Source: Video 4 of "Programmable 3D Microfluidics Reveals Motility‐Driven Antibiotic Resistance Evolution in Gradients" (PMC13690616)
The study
The authors use a 3D microfluidic chip in which a migration channel joins a bacteria reservoir to an antibiotic reservoir. They follow single bacteria in stable gradients of gentamicin, ciprofloxacin or ampicillin, then retrieve cells for resistance tests.

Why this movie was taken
It is one of several clips of cells inside the antibiotic reservoir, here loaded with ampicillin at 100 times the minimum inhibitory concentration (MIC 8 mg/L) for this strain. Cells are E. coli MG1655 expressing the red fluorescent protein mRFP, shown as white spots on black. The coloured spots and lines (red, cyan, green, blue) appear to be software tracks of chosen cells, not extra fluorescent markers. Single panel, focused on the glass substrate. The methods give 120 frames per video at 0.11 s intervals, about 13 s in total; the hour of exposure is not stated. Scale bar 100 µm.

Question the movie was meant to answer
How do E. coli cells in the ampicillin reservoir look and behave, and do they move?

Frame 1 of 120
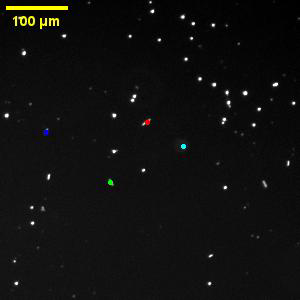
These are E. coli cells near the glass floor of a chip reservoir loaded with ampicillin at 100 times MIC, nominally 800 mg/L. E. coli is normally a rod about 1 µm wide and a few µm long, shaped by a peptidoglycan wall and driven by proton-powered flagella that alternate runs and tumbles. Ampicillin acylates the penicillin-binding proteins that cross-link this wall. In other studies, blocking mainly the septal enzyme PBP3 gives filaments, while broader inhibition gives bulging, wall-deficient spheroplasts or lysis, chiefly in growing cells. Flagellar motors are not a direct target, so the movie asks whether cells under wall attack keep their form and still swim.

Dozens of cells are present, scattered and mostly single, with a few close pairs. Their bright mRFP means many envelopes still hold cytoplasmic protein, though this does not prove viability. Most appear as compact, rounded spots; a few are clear rods, the longest about 11 µm, which may be elongated cells or touching pairs. Blur spreads even this rod to about 4 µm wide, so an ordinary cell of 2 to 3 µm would look round at this resolution, as would a spheroplast or an upright rod. Faint cells are probably above the focal plane, or have lost mRFP. Four cells are marked for tracking; one frame cannot show whether they move.

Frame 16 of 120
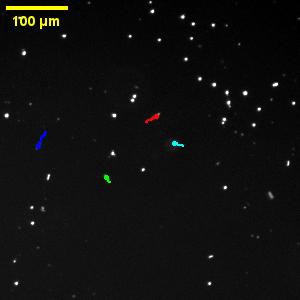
A minority of these cells are swimming, so at least some still have an energized membrane and working flagella despite ampicillin. Over about 1.65 s, the four tracked cells head in different directions with net speeds of roughly 6 to 16 µm/s, too fast for diffusion and too divergent for a shared flow. E. coli in plain medium typically runs at 15 to 30 µm/s, so most are slow, though turns and out-of-plane motion lower these values.

The longest rod, untracked, glides about 20 µm along its own axis while keeping its shape. This favours one elongated cell, or an undivided chain, over two cells touching by chance. Its blurring suggests it is leaving the focal plane.

Most cells hold position and are probably stuck to the glass; they could be alive or dead. One mid-field cell pivots and shifts only a few µm, perhaps loosely attached. No lysis is evident, as expected over so short a time.

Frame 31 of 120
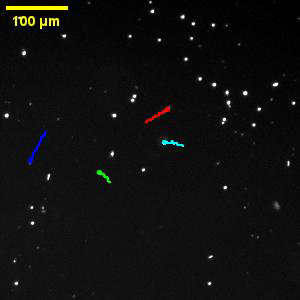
The swimming cells are making sustained, directed progress, so their flagella are still being driven. Over another 1.65 s the four tracked cells keep roughly their earlier headings at net speeds of about 9 to 16 µm/s, and none reverses. The slowest still bends its path gently. E. coli runs in bulk medium last about 1 s on average, so these long, fairly straight paths suggest few strong tumbles; in other work tumbling falls to about 0.5 per second near a still surface (PMC5082759), so ampicillin need not be the cause.

One tracked cell is blurred by a halo, and its marker creeps and then catches up. The halo runs ahead of the marker meanwhile, so this is tracking lag rather than a burst of motor power. An untracked, faint cell also swims about 30 µm on its own straight heading, so the tracks do not include every motile cell; it may hold little mRFP or lie slightly out of focus.

The longest rod advances another 19 µm along its course while blurring further, supporting its exit from focus. The mid-field cell keeps pivoting almost in place, as a loosely held cell might. Most others stay fixed and retain mRFP.

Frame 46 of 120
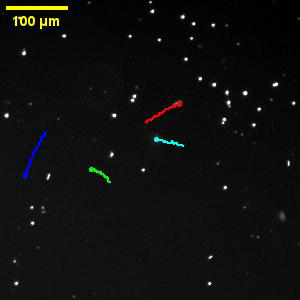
The swimming cells are still driving themselves forward without reversing, so their membranes probably keep enough proton-motive force for the motors. Over this 1.65 s the four tracked cells cover about 13 to 21 µm each (net 8 to 13 µm/s), and the longest rod another 20 µm along its course.

Their paths now bend. The slowest cell curves most clearly, and the tracked cell nearest the edge gently turns the same way, while the other two drift slightly the opposite way. In other studies, E. coli running along a solid wall circles in one direction because body and flagella counter-rotate. This mixed handedness gives no clear sign of shared wall-guided circling; rotational diffusion or differing distance from the glass could explain it.

One swimmer shows an elongated, faint body along its heading, so some motile cells remain rod-like. Most others stay fixed, with the mid-field cell still rocking, and no lysis is evident.

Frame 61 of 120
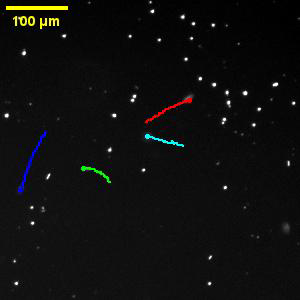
Swimming continues at almost unchanged rates, so the motors of these cells show no decline under ampicillin. The four tracked cells cover about 13 to 25 µm in 1.65 s (8 to 15 µm/s) and the longest rod another 20 µm, none reversing or turning sharply. Their motors are probably still well supplied with proton-motive force. Two paths bend one way and two slightly the other, so shared wall-guided circling remains unsupported. Untracked cells swim too: the faint one passes a stationary cell and travels about 25 µm to the edge of the field, blurring as it goes, and a strongly defocused cell, seen only as a faint broad ring, moves about 20 µm and is probably swimming well above the glass.

The mid-field cell now creeps steadily away by roughly 8 µm, leaving a faint stationary spot where it had been. This cell is therefore not anchored at one point, and overlap with that spot may have contributed to its apparent pivoting. Weak flagellar drive, or drag from intermittent contact with the glass, could explain its slow pace of about 5 µm/s.

A few in-place rods tilt slightly, perhaps held by one end. Most other cells stay put and retain mRFP, with no lysis visible.

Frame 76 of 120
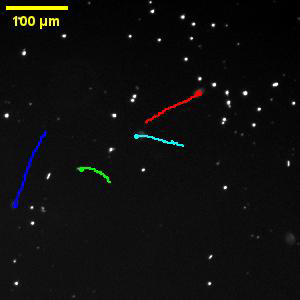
The swimming cells are still propelled, with different speeds. The tracked cell nearest the edge covers about 25 µm in 1.65 s (15 µm/s), while the fourth tracked cell, which is rod-like, and the untracked longest rod cover about 18 to 20 µm each (11 to 12 µm/s), with none reversing. The curving cell appears slowest: its marker advances only a few µm, but its body comes to project ahead of the marker, so at least part of this slowing is tracking lag rather than weaker motor drive.

The curving cell's upper neighbour, blurred by its halo, outruns a creeping marker, which then leaps about 13 µm in a single 0.11 s step and overshoots the body. This is tracking error on a blurred cell rather than a burst of swimming; the cell itself manages roughly 5 to 7 µm/s.

The mid-field cell has nearly stopped creeping and swings its body sideways over a shift of about 2 µm. Intermittent adhesion to the glass with weak flagellar torque would fit; Brownian rocking is also possible. The longest rod's now rounded outline is probably defocus, not spheroplast formation. Most others stay fixed and keep mRFP, with no lysis evident.

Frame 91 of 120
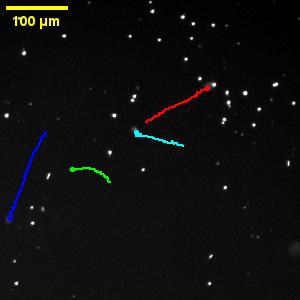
The swimmers keep up their drive, and the curving cell advances about 15 µm in 1.65 s (9 to 10 µm/s) on a straighter heading, with its marker catching up to the body. The tracked cell nearest the edge still covers about 25 µm (15 µm/s), while the fourth tracked cell and the defocused longest rod cover roughly 15 to 18 µm each. Most of these swimmers therefore probably retain ample proton-motive force.

The curving cell's upper neighbour recovers its marker, which falls back toward the body, so the hook in its track is no reversal. The body travels roughly 13 µm, bends gently off its former course and loses much of its blur, so it is probably nearing the focused glass. Interaction with the wall, rotational diffusion or a weak tumble could each cause the bend.

The mid-field cell resumes creeping, about 5 µm along a bent path, while its outline becomes compact. It has probably tipped upright, since rounding into a spheroplast this quickly is unlikely. Most others remain fixed, with no lysis evident.

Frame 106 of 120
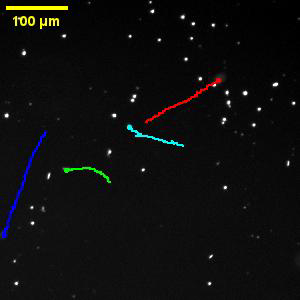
The swimmers are still under flagellar drive, with no sign of failing propulsion during this interval. The tracked cell nearest the edge covers about 28 µm in 1.65 s (17 µm/s), as fast as in any earlier interval. The formerly curving cell travels nearly straight at 7 to 8 µm/s. Its upper neighbour advances about 10 µm and continues on its bent course, so the change of heading was lasting, and its outline has become more compact as it reaches better focus. The longest rod is crossing the field's edge, still gliding, with part of its blurred body in view.

The fourth tracked cell passes a stationary bright cell without displacing it or turning. Its blurred body suggests it crosses at a different depth, and its marker's brief stall there is probably tracking error.

The mid-field cell stops creeping and rocks in place, its compact outline lengthening again. This supports tipping rather than spheroplast formation; weak flagellar torque or Brownian motion on a partial attachment could drive the rocking. Most others stay fixed and retain mRFP, with no lysis evident.

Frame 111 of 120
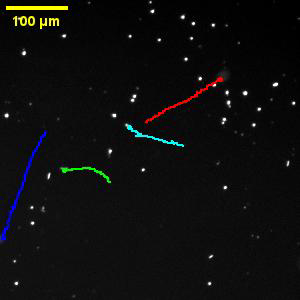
The swimmers are still propelled over this shorter 0.55 s interval, so the cells' flagellar motors are probably still energized. The formerly curving cell advances about 4 µm (7 µm/s), matching its recent pace. Its upper neighbour's marker barely moves, but the cell's bright body emerges about 5 µm ahead along the same course, so the apparent stop is tracking lag rather than a stalled motor. The tracked cell nearest the edge is now crossing out of the field, so its shortened final track says nothing about its speed.

The fourth tracked cell has moved clear of the stationary bright cell it passed, its body advancing roughly 8 µm and running ahead of its marker. It spreads and dims as it goes, probably because it is swimming farther from the focal plane; lysis would not explain its continued directed travel.

The mid-field cell only rocks by about 1 µm, which Brownian motion could explain. The other cells stay put and retain mRFP.

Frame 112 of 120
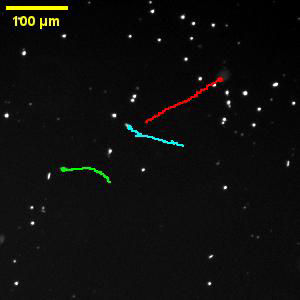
The cells barely change over this 0.11 s step, which is expected: a swimmer at 7 to 17 µm/s covers only about 1 to 2 µm. The tracked cell nearest the edge has lost its track, but its mRFP-bearing body remains as a faint smear at the border. It has therefore not lysed or stopped; the software has probably dropped a defocused cell that is partly out of view. Its blur suggests it is swimming away from the focal plane, so its shape cannot be judged.

The formerly curving cell's marker advances by up to 2 µm and catches up with the body that was just ahead of it, so this is not a speed-up. Its upper neighbour and the defocused fourth cell show no resolvable displacement, too brief a pause to indicate stalled motors. The mid-field cell and the other attached cells stay put and retain mRFP, with no visible new ampicillin damage.

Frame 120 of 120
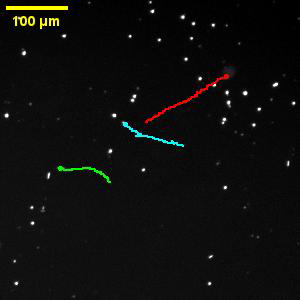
The remaining tracked cells are still swimming as the clip ends, so some E. coli in this ampicillin reservoir keep working flagella. Over 0.88 s the formerly curving cell and its upper neighbour advance about 5 to 8 µm each (6 to 9 µm/s), so the neighbour's brief pause was not a stalled motor. The fourth cell's body travels about 8 to 9 µm (10 µm/s), spreading and dimming as it probably swims farther from focus. The cell at the border has slid farther out, leaving only a faint sliver in view, so it was still moving after its track was lost.

The mid-field cell rocks in place, while most others stay fixed and keep their mRFP.

Blocking wall synthesis does not directly cut power to the motors. In other work, wall bulges appear about an hour into beta-lactam treatment and lysis follows within minutes (PMC8372035). These swimmers may be recently exposed, growing too slowly for the drug to breach their walls, or resistant; 13 s without visible lysis cannot distinguish these. Nor does immobility show that the attached cells are dead, or compactness that they are spheroplasts.

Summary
E. coli swims by spending proton-motive force on flagellar rotation. Ampicillin attacks a different system, the enzymes that cross-link the peptidoglycan wall, so motility can outlast drug exposure until the envelope fails. From 0 to 13.1 s, a small minority of cells swam in divergent directions, ruling out shared flow or diffusion as the main cause; more than 90% of visible spots held their position over any 6.6 s. The tracked cell nearest the edge covered about 185 µm before crossing out of view at about 12 s (15 µm/s). The other three tracked cells averaged roughly 6 to 11 µm/s net, and none reversed. One curved until about 8 s then straightened, while its upper neighbour came into focus and bent gradually, by some 25°, after about 8 s. Three untracked cells also swam: the longest rod glided at 11 to 12 µm/s until it left at about 12 s, a faint cell crossed about 95 µm and left by about 7 s, and a strongly defocused cell moved at roughly 11 to 14 µm/s, probably well above the glass. A mid-field cell alternately rocked and crept. Most cells stayed in place, probably attached to the glass, and retained mRFP. No lysis was evident, and apparent rounding in swimmers was probably defocus or tipping.

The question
The movie answers this partly. On movement the answer is clear: about seven cells swim actively in the ampicillin reservoir, shown by the lengthening, divergent tracks in frames 46, 76 and 111, while most remain in place from frame 1 to 120. The study's own caption calls this low motility. In its companion gentamicin-reservoir clip about half the cells leave their positions within a similar number of frames, and in the ciprofloxacin clip about 10 to 25%; cell density and probably exposure differ, so the contrast is not proof of a drug effect. On appearance it is weaker. Most cells look compact, and a few are clear rods, including one about 11 µm long in frame 1, but blur 4 to 6 µm wide cannot separate spheroplasts from short or upright rods. The movie cannot show viability, resistance or how ampicillin changed behaviour, because it lacks exposure time, an untreated comparison and growth data. The drug's identity and dose come from the background, not the frames.

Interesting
1. The longest rod swims while elongated. PBP3 inhibition may have blocked septation without disabling its flagella, but it could be a naturally long cell or a short chain. In another study, motile E. coli grown near the ampicillin MIC lengthened three- to fourfold (PMC8536744), so the first reading is plausible. Confidence in motility is high, in the cause low. Membrane and FtsZ labelling, with length distributions across doses and a no-drug control, would test this.

2. The swimmers make long runs with only gradual bends and no reversal, although free-swimming E. coli typically tumbles about once a second. Surfaces suppress tumbling, but about 0.5 per second remained near a still wall in other work (PMC5082759), so altered chemotaxis signalling, missed brief tumbles or the choice of cells to track may also contribute. Confidence is moderate for few large turns, low for cause. Faster 3D tracking with and without ampicillin, and a smooth-swimming cheY mutant, would help.

3. Swimming and stationary cells coexist, and the mid-field cell switches between creeping and rocking. Adhesion, differing energy state or recent arrival could explain this. Confidence is high in the behaviours, low in their cause. Membrane-potential and viability dyes, flagellar labelling, anti-adhesive glass, and retrieval of each class for regrowth and MIC tests would separate these.

